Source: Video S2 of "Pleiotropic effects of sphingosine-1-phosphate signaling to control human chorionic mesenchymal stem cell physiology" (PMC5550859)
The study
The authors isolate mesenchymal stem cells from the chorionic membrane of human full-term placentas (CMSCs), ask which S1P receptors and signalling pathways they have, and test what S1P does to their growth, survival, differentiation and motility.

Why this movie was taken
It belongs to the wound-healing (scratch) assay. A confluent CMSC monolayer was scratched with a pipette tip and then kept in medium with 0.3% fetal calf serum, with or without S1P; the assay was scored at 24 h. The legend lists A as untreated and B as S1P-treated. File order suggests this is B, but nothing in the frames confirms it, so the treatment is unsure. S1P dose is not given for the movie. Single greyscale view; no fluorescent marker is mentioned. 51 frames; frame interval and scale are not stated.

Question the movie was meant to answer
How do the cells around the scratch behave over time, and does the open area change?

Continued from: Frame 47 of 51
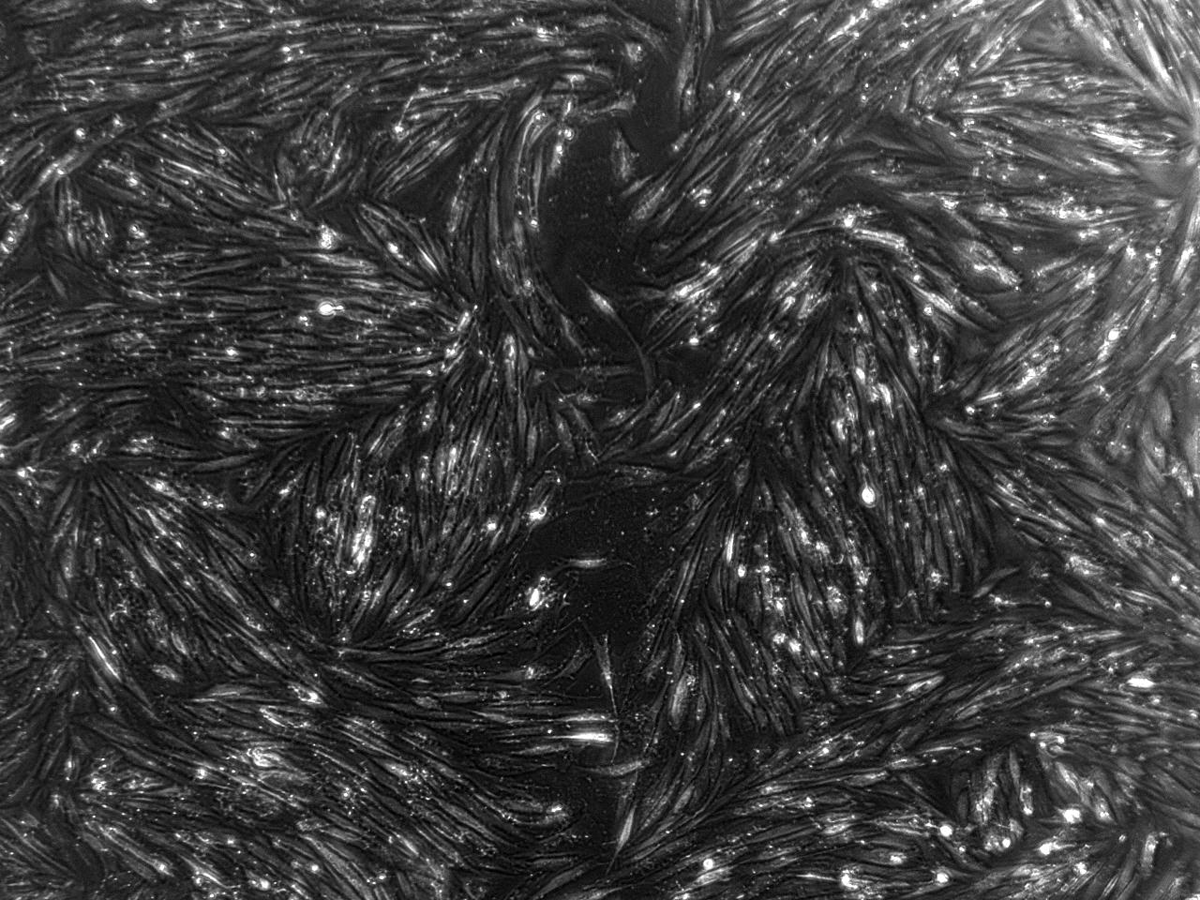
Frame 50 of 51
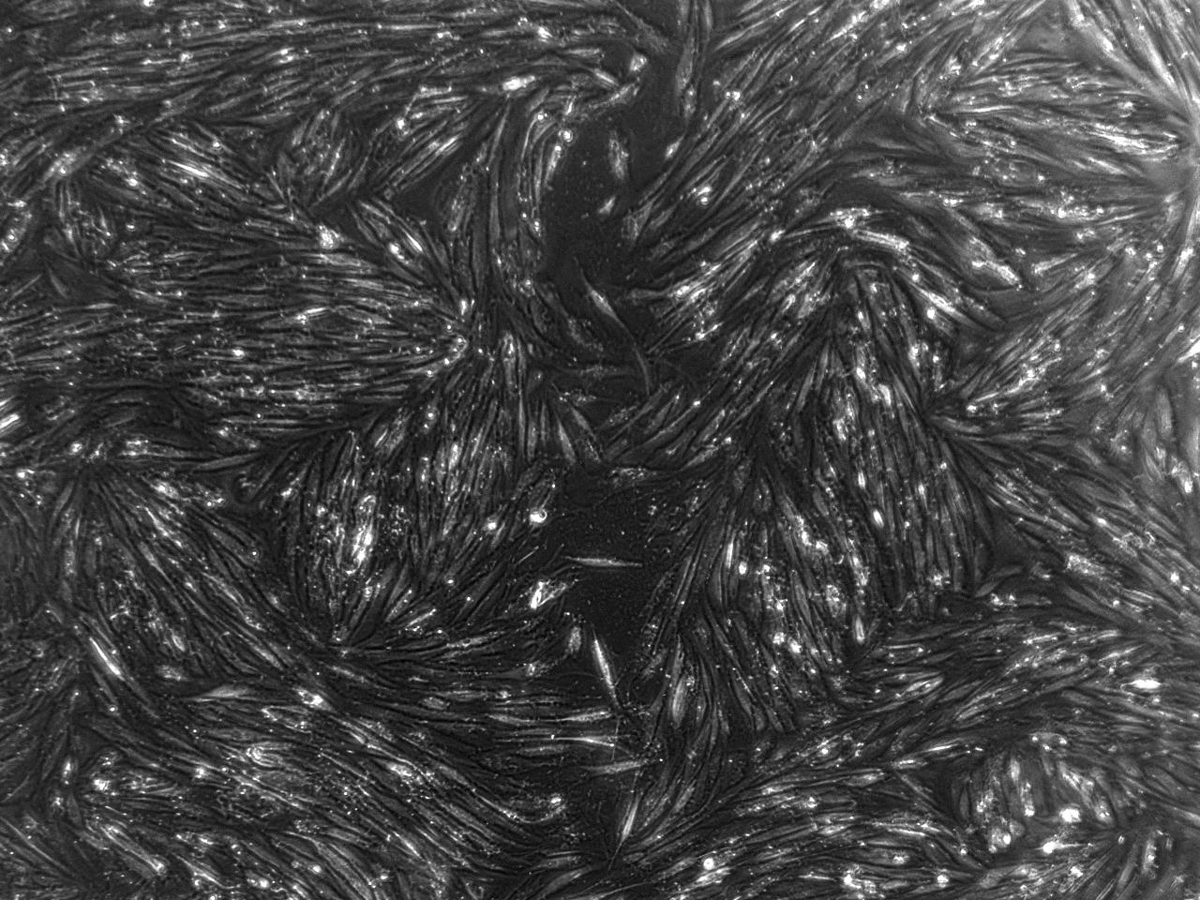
The sheet keeps its bridge and two open pockets, so these last steps show single cells re-gripping and dividing rather than further closure.

In the lower pocket, the isolated bar lengthens steadily into a tapered spindle, so it is probably a whole cell that let go of the margin and is now polarising on bare matrix, not a fragment. The mid-gap spindle below it draws together into a thicker, brighter body, perhaps as myosin shortens it, while the bright cell lower down at the edge dulls and thins, consistent with spreading.

In the upper pocket, a short spindle tip at the clump's margin shrinks into a small body, which then lies free in the pocket just below the isolated oval cell and tapers. It is probably a small cell or shed fragment that left the margin.

Deep on the clump's side, the newly rounded cell splits into two bright, tapered daughters that move apart along the spindle axis, the clearest division yet. Its counterpart opposite becomes a touching pair and then flattens, and another cell nearer the lower end of that side does the same. None of these lies at the gap, so motility still explains its partial closure best.

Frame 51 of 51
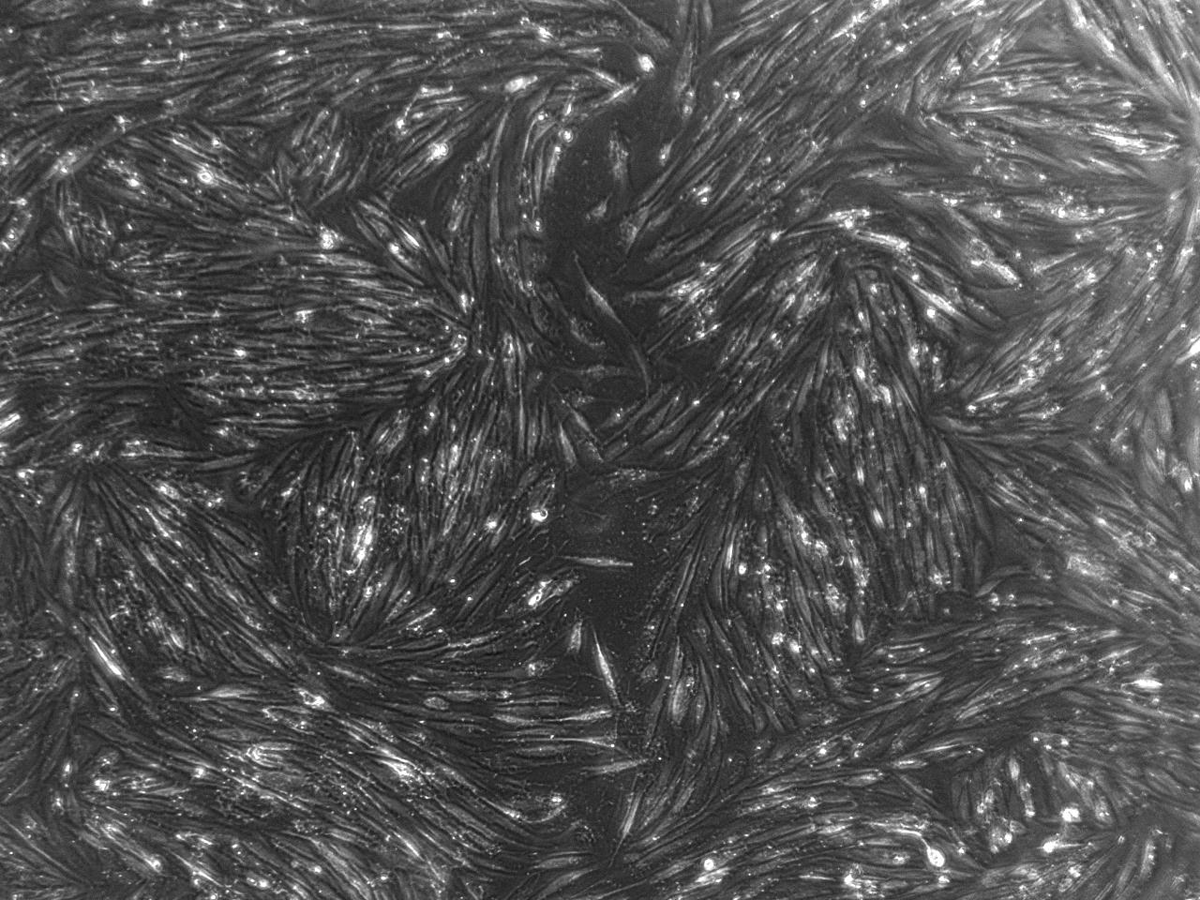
The sheet ends with its wound only partly closed: the bridge and both open pockets hold over this last step, and the deep swirls keep their alignment. At the top of the upper pocket, the detached cell that lost its grip earlier becomes a bright, compact sphere again, so it has not managed to re-spread. Near the bottom of the field, well behind the margin, another brightens and rounds with a short tail still attached. Both stand out despite general paling, so contraction, loosened adhesion or early mitosis is plausible, but neither shows daughters. In the lower pocket, the isolated spindle holds its place and looks no longer than before, so its lengthening has probably paused.

Across the movie, edge cells probed first, then crossed one by one, gripping, bridging and sometimes losing hold. Divisions recurred throughout the sheet in spite of low serum, and one at the margin below the clump put two daughters where the bridge later formed. Most others lay away from the gap, so motility best explains the narrowing, with division adding some cells. Without confirmed treatment, the movie cannot say whether S1P sped or restrained it.

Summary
Placental mesenchymal stem cells form a dense sheet of aligned spindles and fill a scratch by crawling individually or in small groups, while cells within the sheet keep dividing. Probably, Rac-driven protrusions grip the bare matrix and myosin then pulls the body forward; neither molecule is visible here. The frame interval is unknown, so times are frame numbers.

From frames 1 to 3 the margins stayed put. By frames 10 to 12 edge cells had extended fine processes, and a bright clump of rounded cells had re-spread into spindles. Single cells began entering around frame 18, and bodies followed by frame 26. By frame 33 cells from both margins had formed a bridge below the clump, splitting the gap into two pockets. The bridge held to frame 51, although some cells shortened, rounded or lost contact, notably from frame 43 to 47. About twenty cells rounded for one to a few frames and then became daughter pairs, so low serum did not stop division. Most lay inside the sheet, but one, at frames 17 to 20, sat at the margin below the clump. The swirling domains largely persisted.

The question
The movie answers partly. The open area clearly shrinks but does not fully close: frame 1 shows a continuous cell-free strip, frame 19 a slightly narrower one with uneven edges, and frames 45 and 51 two pockets with spindles lying inside them. From frame 19 to 51 the mean open width at matched sites falls by roughly 60 to 80%, depending on how open ground is defined. In the paper's companion wound movie, which starts with a wider gap, it falls by only about 10 to 16% over the same frames. If file order follows the legend, the companion is untreated and this one received S1P, which would fit S1P speeding entry. In human marrow stem cells S1PR1 and S1PR3 promote migration and S1PR2 restrains it [PMC4132341]. But neither treatment nor frame interval is confirmed, and this is one wound of each kind, so S1P's effect is not shown.

Cells around the scratch lag, probe, then cross unevenly, forming contacts that may hold or fail. Narrowing mostly reflects motility, because it is done by cells seen crawling and spreading from the margins. Division contributes some cells, and its share is not resolved. The culture shifted under the lens at frames 13 and 19, so widths must be compared at matched sites.

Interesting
1. Division at the wound edge may feed the bridge. An edge cell below the clump rounded, split into two and both daughters spread toward the gap, where the bridge closed by frame 33. The division is well supported; whether it was needed is unknown. Blocking mitosis while leaving migration intact would test it. Spindle alignment at the margin is a weaker explanation: edge-parallel spindles border both the bridge and the open upper pocket.

2. The sharp bend deep on the clump's side persists from frame 1 to frame 51, and deep spindle axes there change by only about 9 degrees on average by frames 44 to 49, so wounding does not visibly reorganise the sheet there. It may be a pinned alignment defect. Persistence is clear; pinning is a guess. Orientation mapping with traction-force microscopy, with and without myosin inhibition, could test it.

3. Cells in the clump re-spread, and their region later helped build the bridge. Detached but living cells may recover and contribute to repair. Re-spreading is well supported; their contribution to the bridge is less certain. Nuclear tracking with a viability dye would test both.

